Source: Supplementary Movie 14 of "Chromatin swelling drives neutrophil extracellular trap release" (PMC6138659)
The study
The authors isolate neutrophils from the blood of healthy human donors, stimulate them to form neutrophil extracellular traps (NETs, extracellular meshworks containing the cell's own DNA), and follow single cells with live fluorescence and atomic force microscopy to study the physical side of this process, called NETosis.

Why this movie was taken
It is one of three single-cell examples taken from a larger confocal time-lapse of neutrophils given 100 nM PMA, a chemical trigger of NETosis. In the larger movie chromatin was stained with Hoechst 33342 and the membrane with PKH26. This crop is a single greyscale panel, most likely the Hoechst (chromatin) channel alone, so the cell outline may not be visible. Before responding, a neutrophil nucleus is normally divided into lobes. The printed clock (h:min:s) runs from 00:34:00 to 03:12:00, presumably counted from PMA addition, at 2 min per frame (80 frames). Scale bar 2 µm.

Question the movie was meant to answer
How do the shape, extent and distribution of chromatin in a single neutrophil change, if at all, over time after stimulation?

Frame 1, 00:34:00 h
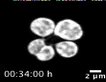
This neutrophil still keeps its DNA packed in a segmented nucleus 34 minutes into the recording's clock, presumably counted from PMA addition. Four or five lobes, each about 3 to 5 µm long, sit in a ring; two of them overlap or are broadly joined. Faint threads cross the central gap, probably the thin chromatin-containing bridges that make the lobes one nucleus rather than separate bodies. If this is the Hoechst channel, as seems likely, the bright rims and internal patches are dense heterochromatin, much of it held against the nuclear envelope, and the dimmer pockets are looser chromatin. The sharp lobe borders suggest the envelope still confines it, although neither envelope nor plasma membrane is labelled here.

In other work, PMA activates protein kinase C, and NADPH oxidase then produces reactive oxygen species. Granule proteases such as neutrophil elastase reach the nucleus and cut histones, and histone citrullination can contribute; the chromatin loosens, swells and eventually escapes when the envelope and then the plasma membrane give way. None of that signalling is visible here. The experiment asks when this compartmentalised chromatin loses its lobes and texture, and how far it spreads. For now, any early response has left the nuclear architecture essentially intact.

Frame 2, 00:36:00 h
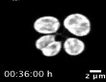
The neutrophil is rearranging its nuclear lobes without yet decondensing its chromatin. Most of the nucleus moves about 1.5 µm in two minutes, but one lobe lags at roughly half that. It becomes flatter, and a gap of about 0.7 µm opens between it and the largest lobe, which it had touched. In the membrane channel of the parent recording (PKH26), the spread outline of this same cell moves less than 0.1 µm in that time. The nucleus is therefore shifting inside a cell that stays put, not being carried by stage drift or crawling.

The lobes still move partly independently, as expected if only thin, flexible bridges join them; faint threads remain in the central gap. Cytoskeletal forces or cytoplasmic flow are probably pushing and turning them, though actin is not labelled. The smallest separate lobe loses its tapered inner end and rounds up, which could reflect relaxed tension on its bridge or simply rotation within the optical section.

Lobe areas barely change, and the dense rims and internal patches persist, so this is reshaping rather than chromatin swelling.

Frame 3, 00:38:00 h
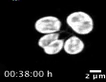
The neutrophil is still shifting its nuclear lobes against one another, more slowly than in the previous interval, and its chromatin remains condensed. The largest lobe and the overlapping pair move about 0.5 to 0.6 µm, while the other two move only about 0.2 µm. The gap between the two upper lobes therefore widens from roughly 0.7 to 1 µm, as the overlapping pair closes on the smallest separate lobe.

The threads crossing the central gap now look longer and clearer, and the smallest lobe is drawn to a point toward them. Tension carried through the bridges probably causes this, although rotation or a slight focus change could also bring them into view. Because a taper has returned within two minutes, the rounding noted at 00:36 was reversible and not a first step of decondensation.

The largest lobe carries its two dim pockets along with it almost unchanged, so its chromatin still moves as a cohesive body. Lobe areas stay nearly constant and no diffuse DNA signal appears between them, giving no sign of swelling or escape.

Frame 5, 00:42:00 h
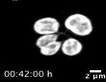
The neutrophil's nucleus is settling: its lobes now move largely together, about 0.3 to 0.5 µm in four minutes, and the gap between the two upper lobes holds near 1 µm. The cell outline, seen in the parent recording's membrane channel, hardly moves, so this shared shift is the nucleus repositioning within the cell rather than crawling or stage drift.

The lobes still deform locally. The smallest gradually loses its point and rounds again, while the diagonal thread beside it fades. Changing bridge tension would fit, but so would rotation or a focus shift, so the fading does not show that a bridge broke. The main arched thread persists. The largest lobe flattens slightly and develops a shallow notch where a faint branch approaches it, possibly a bridge attachment site.

By the end, a mottled dim zone links the largest lobe's two formerly distinct pockets. This could be internal chromatin rearrangement, perhaps early loosening, but a different optical section is equally plausible. Its dense rim and nearly unchanged area argue against swelling, and no DNA signal spreads beyond the lobes.

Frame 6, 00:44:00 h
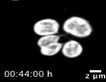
The neutrophil is again moving its lobes unevenly while keeping its chromatin condensed. The largest lobe shifts about 0.4 µm toward its neighbours, while the striped lobe beside it moves only about 0.2 µm, so the gap between them narrows from roughly 1 to 0.75 µm. Its widening was therefore reversible, as expected for lobes swinging on flexible tethers under probable cytoskeletal forces.

The thread in the central gap has lost some of its arch and now runs more directly to the largest lobe's notch, which strengthens the idea that a bridge attaches there. Its branch toward the smallest lobe is barely visible, but that could be a focus change.

The largest lobe elongates slightly, and the mottled dim zone between its pockets persists and looks smoother. Local chromatin loosening is possible, but the lobe's edge has also blurred, so motion or defocus could contribute. The other lobes keep their internal patterns, area barely changes, and no DNA signal spreads outside, so general decondensation is not evident.

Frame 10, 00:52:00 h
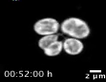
The neutrophil is drawing its lobes into a tighter cluster while its chromatin stays condensed. The gap between the striped and largest lobes narrows from about 0.75 to 0.45 µm. In the last two minutes the smallest lobe shifts about 0.6 µm, almost closing its gap with the largest, while its overlapping neighbour turns and shortens in view. This uneven movement probably still reflects cytoskeletal forces.

The smallest lobe's separate dim patches gradually merge into a broad grey interior behind a denser rim, and the largest lobe's dim zone broadens. Most of the accompanying fading is shared: rims and interiors dim almost in step, lobe cores holding at about 70 to 85% of rim brightness, and the other neutrophils in the parent field fade over the same minutes. Bleaching therefore explains most of it, and the rims look sharper partly because they were saturated before. Local patch rearrangement is real, but loosening is not yet clear. Areas stay nearly constant, and no DNA spreads outside.

The arched thread's branch toward the smallest lobe is visible again, so its earlier fading was not breakage. Because the thread now continues mainly to that lobe, my inferred attachment at the largest lobe's notch is less certain.

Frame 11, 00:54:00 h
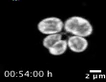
The neutrophil is still carrying its nucleus as a tethered cluster and packing the lobes closer, with no sign that the chromatin is expanding. All the lobes travel the same way by about 0.6 to 0.9 µm, while the cell outline in the parent recording's membrane channel stays in place, so the nucleus is moving through the cytoplasm. The smallest lobe goes furthest and the largest least, bringing the two into apparent contact, while the gap between the striped and largest lobes narrows to roughly 0.25 to 0.3 µm. That difference probably reflects cytoskeletal forces acting on flexibly joined lobes. The thread toward the smallest lobe is shorter and hazier, as expected if a bridge slackens when its ends approach, though focus could contribute.

The largest lobe keeps its dense wedge and broad dim interior, and the smallest keeps its grey centre inside a dense rim. Lobe cores now lose signal slightly faster than rims in every lobe. Because these patterns persist through the movement, a momentary focus change explains them less well, and slow internal loosening remains possible. Lobe areas are unchanged and the borders still confine the DNA.

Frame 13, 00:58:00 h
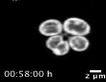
The neutrophil is redistributing chromatin inside its lobes, leaving dimmer interiors within a clearer dense rim, while the lobes pack closer. In the largest lobe, the dense wedge reaching in from the envelope side shrinks over four minutes to a fainter patch, and the dim zones around it merge. The change is progressive and affects every lobe to some degree, while rims and the overlapping pair's dense patch stay bright, so bleaching alone explains it poorly. Interior chromatin is probably loosening or moving toward the nuclear envelope, though a focus shift remains possible.

This is not yet swelling: the lobes together cover roughly 10% less area in section, through slight contraction or a change of optical plane. The overlapping pair moves about 0.5 µm toward the smallest lobe, almost closing their gap, and the central space shrinks as the striped lobe also shifts inward. These converging movements cannot be stage drift. Cytoskeletal compression is possible, but other work disagrees on what actin is doing an hour after PMA: one group notes actin staining already falling within 60 minutes (PMC7502743), another finds Rho kinase activity peaking then (PMC8899566). Borders remain sharp, with no DNA visibly escaping.

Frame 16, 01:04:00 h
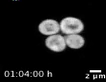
The neutrophil is now losing its heterochromatin architecture: DNA that was packed against the envelope is spreading evenly through each lobe. Little changes until 01:00; then, within about four minutes, the dense rims fade as the interiors fill in. The smallest lobe becomes almost uniform, while the largest keeps a shrinking dim core. Chromatin is probably detaching from the envelope and decondensing, perhaps through histone modification or cleavage, which are not visible here. This refilling corrects my 00:58 suggestion of net movement toward the envelope.

The overlapping pair loses its cleft and becomes one rounded body with a remaining dense patch, so its lobes have probably merged. The lobes converge and the central gap closes, hiding the threads.

The three separate lobes cover about 15% less area, so mixing precedes swelling. A section nearer the lobe tops could contribute to both the smaller area and the evenness, but borders still confine the DNA.

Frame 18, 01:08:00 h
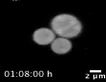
The neutrophil has evened out its chromatin but not yet lost its nuclear lobes: homogenisation finishes in two minutes, then the lobes are rapidly repositioned in the next two. By 01:06 all four bodies remain, but the largest lobe's dim core has nearly gone and the overlapping pair's dense patch has mostly dispersed. Evenness across all lobes without a loss of area weakens the lobe-top section explanation.

By 01:08 one oval, about 5.5 by 4.3 µm, stands where two bodies had been. It covers roughly the sum of the largest and smallest lobes, which were already in contact, but a faint oblique streak runs across it. That streak is best read as the boundary between two lobes pressed tightly together, so contact or overlap fits better than fusion. The lamina is unlabelled, so opening of the bridge cannot be excluded.

Total area rises only about 2% in the last two minutes, so swelling in section has not begun. Signal nonetheless drops by roughly 15%; expansion in depth could dilute it, but bleaching and a slightly different optical plane could too. Borders still confine the DNA.

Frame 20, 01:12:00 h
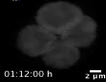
The neutrophil has crossed into abrupt chromatin swelling, and this movie catches one lobe going first. By 01:10 the lowermost lobe more than doubles in sectional area and drops to less than 40% of its brightness, pushing a taper between neighbours that hardly change. By 01:12 the rest have followed: four pale bodies cover about three times the earlier total area, in a cluster about 14 by 11 µm. Area and dimming roughly balance, so dilution of the DNA explains the fading better than bleaching.

The lead is probably short. In the parent recording, at the same clock reading of 01:10 but apparently in another plane or moment of the acquisition, all four lobes of this cell are already swollen. The lobes may therefore give way within seconds of one another.

A local restraint probably fails, most likely the lamina, after which the loosened polymer swells with little need for motors. In fixed cells of the same study, lamin B1 had ruptured by a chromatin area of about 42 µm², a value this nucleus passes as it goes from about 37 to 110 µm². Rounded outlines show the chromatin still coheres lobe by lobe; escape is not shown. Brighter bands lie where lobes press or overlap.

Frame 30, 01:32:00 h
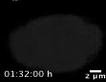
The neutrophil's chromatin has lost its nuclear compartments and merged into one nearly uniform mass that fills much of the cell. At 01:16 brighter seams still divide the swollen lobes. They blur by 01:18, are barely traceable at 01:22 and are gone by 01:26, so the envelopes between lobes have probably broken down and let the loosened DNA mix. Small dark spots inside at 01:26 to 01:28, lost by 01:32, may be organelles or cytoplasm enclosed by advancing chromatin; membrane-dye-positive material does sit near the centre of this cell in the parent recording.

Spreading stops before mixing finishes. The mass gains only about a fifth in area after 01:12, all of it by 01:16, then holds near 130 µm² as it lengthens to about 16.5 µm, narrows to 10 µm and loses the clefts in its outline. The uppermost lobe's outer edge even retreats about 2 µm, which free swelling would not produce. Confinement explains this: in the parent recording's PKH26 channel the spread cell retracts from about 01:14, and its membrane closes into a ring around the chromatin. Dimming exceeds the area gain, so expansion in depth or bleaching also contributes. No DNA has visibly escaped.

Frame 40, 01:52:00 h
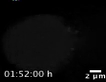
The neutrophil has most likely just ruptured on one side and begun releasing its DNA. Until 01:50 the chromatin stays confined and slowly shrinks and rounds up, shortening from about 16.5 to 15 µm while its width holds near 10 µm and its area falls about 10%. Its membrane ring, seen in the parent recording, tightens over the same time, so a rounding, contracting cell surface is closing around a swollen polymer; pressure itself is not measured.

Then, within a single two-minute interval, one end of the mass loses its smooth border and pulls back by up to 3 µm, while the opposite edge hardly moves and stays intact. Very faint signal now extends many micrometres beyond the frayed side, past the edge of the crop, as expected if chromatin escapes through a local breach and thins quickly. In the parent recording the PKH26 ring becomes notched on exactly this side while the rest stays closed, which supports a local membrane rupture.

Three submicrometre specks at the opening may be compacted chromatin remnants or DNA caught on membrane debris. The remaining mass dims further, probably through DNA or dye loss and dilution, with bleaching contributing.

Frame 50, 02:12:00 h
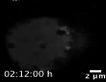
The neutrophil's remaining chromatin stays inside the breached cell and becomes brighter from the opening inward. The mass is dimmest at 01:54 to 01:56. Chromatin beside the breach then brightens first, and by 02:08 it is more than half as bright again as the far end, which follows more slowly; overall signal about doubles by 02:12. A front starting at the opening fits fresh Hoechst entering through the ruptured membrane and binding DNA as it goes; compaction at the opening could add to it. This recovery can occur on top of bleaching.

Release is brief. The widest, thinnest haze is seen at 01:52 to 01:54, and the plume is brightest at 01:54. After that only a faint cloud within about 4 µm of the breach remains and fades, so escaped DNA disperses or is too dilute to see.

The main mass loses nearly 20% of its area, its intact sides retreating about 0.5 µm. The membrane ring in the parent recording shrinks too, by about 10%, so the whole cell remnant draws in, not the chromatin alone.

Chromatin-free gaps appear by 02:02 in the centre and beside the opening, then near the opposite edge, and sharpen. They may be organelles, vacuoles or fluid-filled tears. The specks at the opening grow into brighter clumps lying just inside the membrane-rich rim.

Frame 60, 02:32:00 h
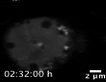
The neutrophil's remaining chromatin has largely stopped contracting and is becoming more heterogeneous inside. Its outline changes by only a few tenths of a micrometre in 20 minutes, so the loosened network and the membrane around it are probably near a mechanical balance. The mass brightens by nearly half until about 02:24, with the far end catching up on the side of the breach, and then levels off; the escaped plume fades after 02:20. Bleaching cannot explain this; Hoechst equilibrating through the remaining DNA and dispersal of the thin DNA outside would fit.

Three chromatin-free spaces near the margin enlarge steadily, the upper one from a faint patch to a round hole about 1.7 µm wide. Their smooth, round shape makes vacuoles or fluid pockets likelier than the tears I suggested, though their contents are unlabelled. The gap beside the opening instead narrows as its clumps draw inward.

A new bright clump appears by 02:22 next to the central gap and grows to about 1 µm. Clumping is therefore not confined to the breach. In the parent recording, membrane-dye-positive material has long lain within about 1 µm of this spot, so DNA may be collecting on organelle remnants; local compaction, dye aggregation or slow focus drift could also contribute.

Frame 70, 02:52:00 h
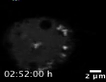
The neutrophil's dense clumps keep gaining signal while the loosened chromatin around them dims, within an outline that changes little. After about 02:38 the earlier brightening reverses: the main mass loses roughly a quarter of its signal and its border becomes hazier, especially opposite the breach. The other neutrophils in the parent field fade at least as fast over the same minutes, so bleaching or falling dye is enough to explain most of this; DNA dispersing from this cell is not shown. The clumps nevertheless brighten, which shared fading cannot produce. The external plume is now almost undetectable, so no renewed outward burst is evident.

The central clump lengthens from about 1.2 to 1.6 µm and becomes branched as it shifts roughly half a micrometre, while a second compact clump brightens beside the opening. Local chromatin compaction or aggregation, perhaps on membrane remnants, is likely, although structures turning into the section could look similar.

The upper chromatin-free space widens from 1.7 to about 2.1 µm and darkens, consistent with a growing vacuole or fluid pocket. The space opposite the breach loses definition, while the third widens slightly until about 02:46 before blurring, so the shared enlargement has ended.

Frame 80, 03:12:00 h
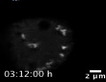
The neutrophil's chromatin is separating further in appearance into a faint background and a few dense clumps, including on the side opposite the apparent breach. A faint haze there at 02:52 sharpens by 02:58 and by 03:06 is a bright clump about 1 µm long, beside a small dark space. The central clump meanwhile extends an arm toward it, lengthening from about 1.7 to 2 µm, and by 03:08 its hooked outline partly encloses a dim spot. Loosened chromatin may be collapsing or aggregating locally, perhaps around residual organelles, but slow focus drift could also bring existing strands into the section.

The main mass dims by another third, and its border opposite the breach fades inward by roughly half a micrometre. Every neutrophil in the parent field fades in this period, so bleaching or dye loss is a sufficient cause, and DNA loss cannot be read from it. The clumps near the opening persist at nearly constant brightness. The upper chromatin-free space stays near 2.1 µm, so its growth has stopped.

No fresh release is visible. After abrupt swelling near 01:10, mixing by 01:26 and probable rupture between 01:50 and 01:52, much of this cell's chromatin still remains in place.

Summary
After PMA, this neutrophil dismantles its lobed nucleus, turning packed chromatin into a swollen polymer mass. Known NETosis chemistry (reactive oxygen species, elastase, histone modification) probably drives this but is unlabelled. From 00:34 to about 01:00 the lobes shift and pack together on thin tethers inside a cell whose outline, seen in the parent recording, hardly moves; cytoskeletal forces are the likely but untested cause. Between 01:00 and 01:06 the dense rims and patches even out with little area change. From 01:08 to 01:12 the lobes swell abruptly to about three times their sectional area. The mass stops spreading by 01:16, held by the plasma membrane, which the parent recording shows closing into a ring around it; the seams vanish by 01:26. Between 01:50 and 01:52 one side frays and faint signal spreads beyond it, probably a breach with DNA release. The remnant then shrinks by nearly 20%, brightens from the breach inward, and develops round chromatin-free spaces and dense clumps. Its later dimming is shared by every cell in the parent field. Much of the chromatin is still in place at 03:12.

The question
Chromatin shape goes from four or five compact lobes to one rounded mass. Its extent in section dips by about a quarter before swelling, rises about 3.6-fold from that minimum (nearly threefold from the start), then falls partway back. Its distribution goes from patchy to nearly uniform, then to a dim background with clumps and voids. The movie answers this clearly for one cell up to the merged mass: 00:34 and 00:44 show lobes, 01:04 homogenisation, 01:10 to 01:12 swelling, 01:26 to 01:32 merging. It answers only partly for release: 01:52 shows a frayed side, and the parent membrane channel shows the ring notched there. A single optical section leaves volume unknown. The two sister example cells also swell and then spill DNA, but at other times, and without an untreated control PMA dependence cannot be shown.

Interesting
Chromatin homogenises before it swells, by about four to six minutes. Release from the envelope and heterochromatin loss may be separate from the loss of mechanical restraint. I am fairly confident of the order, less so of the cause; imaging lamin B1 and citrullinated or cleaved histones alongside three-dimensional chromatin volume would test it.

At 01:10 one lobe has more than doubled in area while its neighbours hardly change, yet the parent recording shows all four swollen at the same clock reading. The lobes may give way one by one within seconds, each at its own lamina. The snapshot is clear, the mechanism a guess; second-scale imaging of labelled lamina, with local laser damage to one lobe, could test it.

After the apparent breach, the remaining chromatin brightens as a front moving in from the opening, and a sister cell brightens unevenly, outer parts first, after its own sudden dimming. Hoechst entering through the rupture is the likeliest reason, so brightness then reports dye access as well as DNA density. Clumps appear near membrane-dye-positive material and keep brightening while everything else fades; they may be DNA collecting on membrane or granule remnants. A second, impermeant DNA dye with z-stacks, granule labels and DNase would separate these.

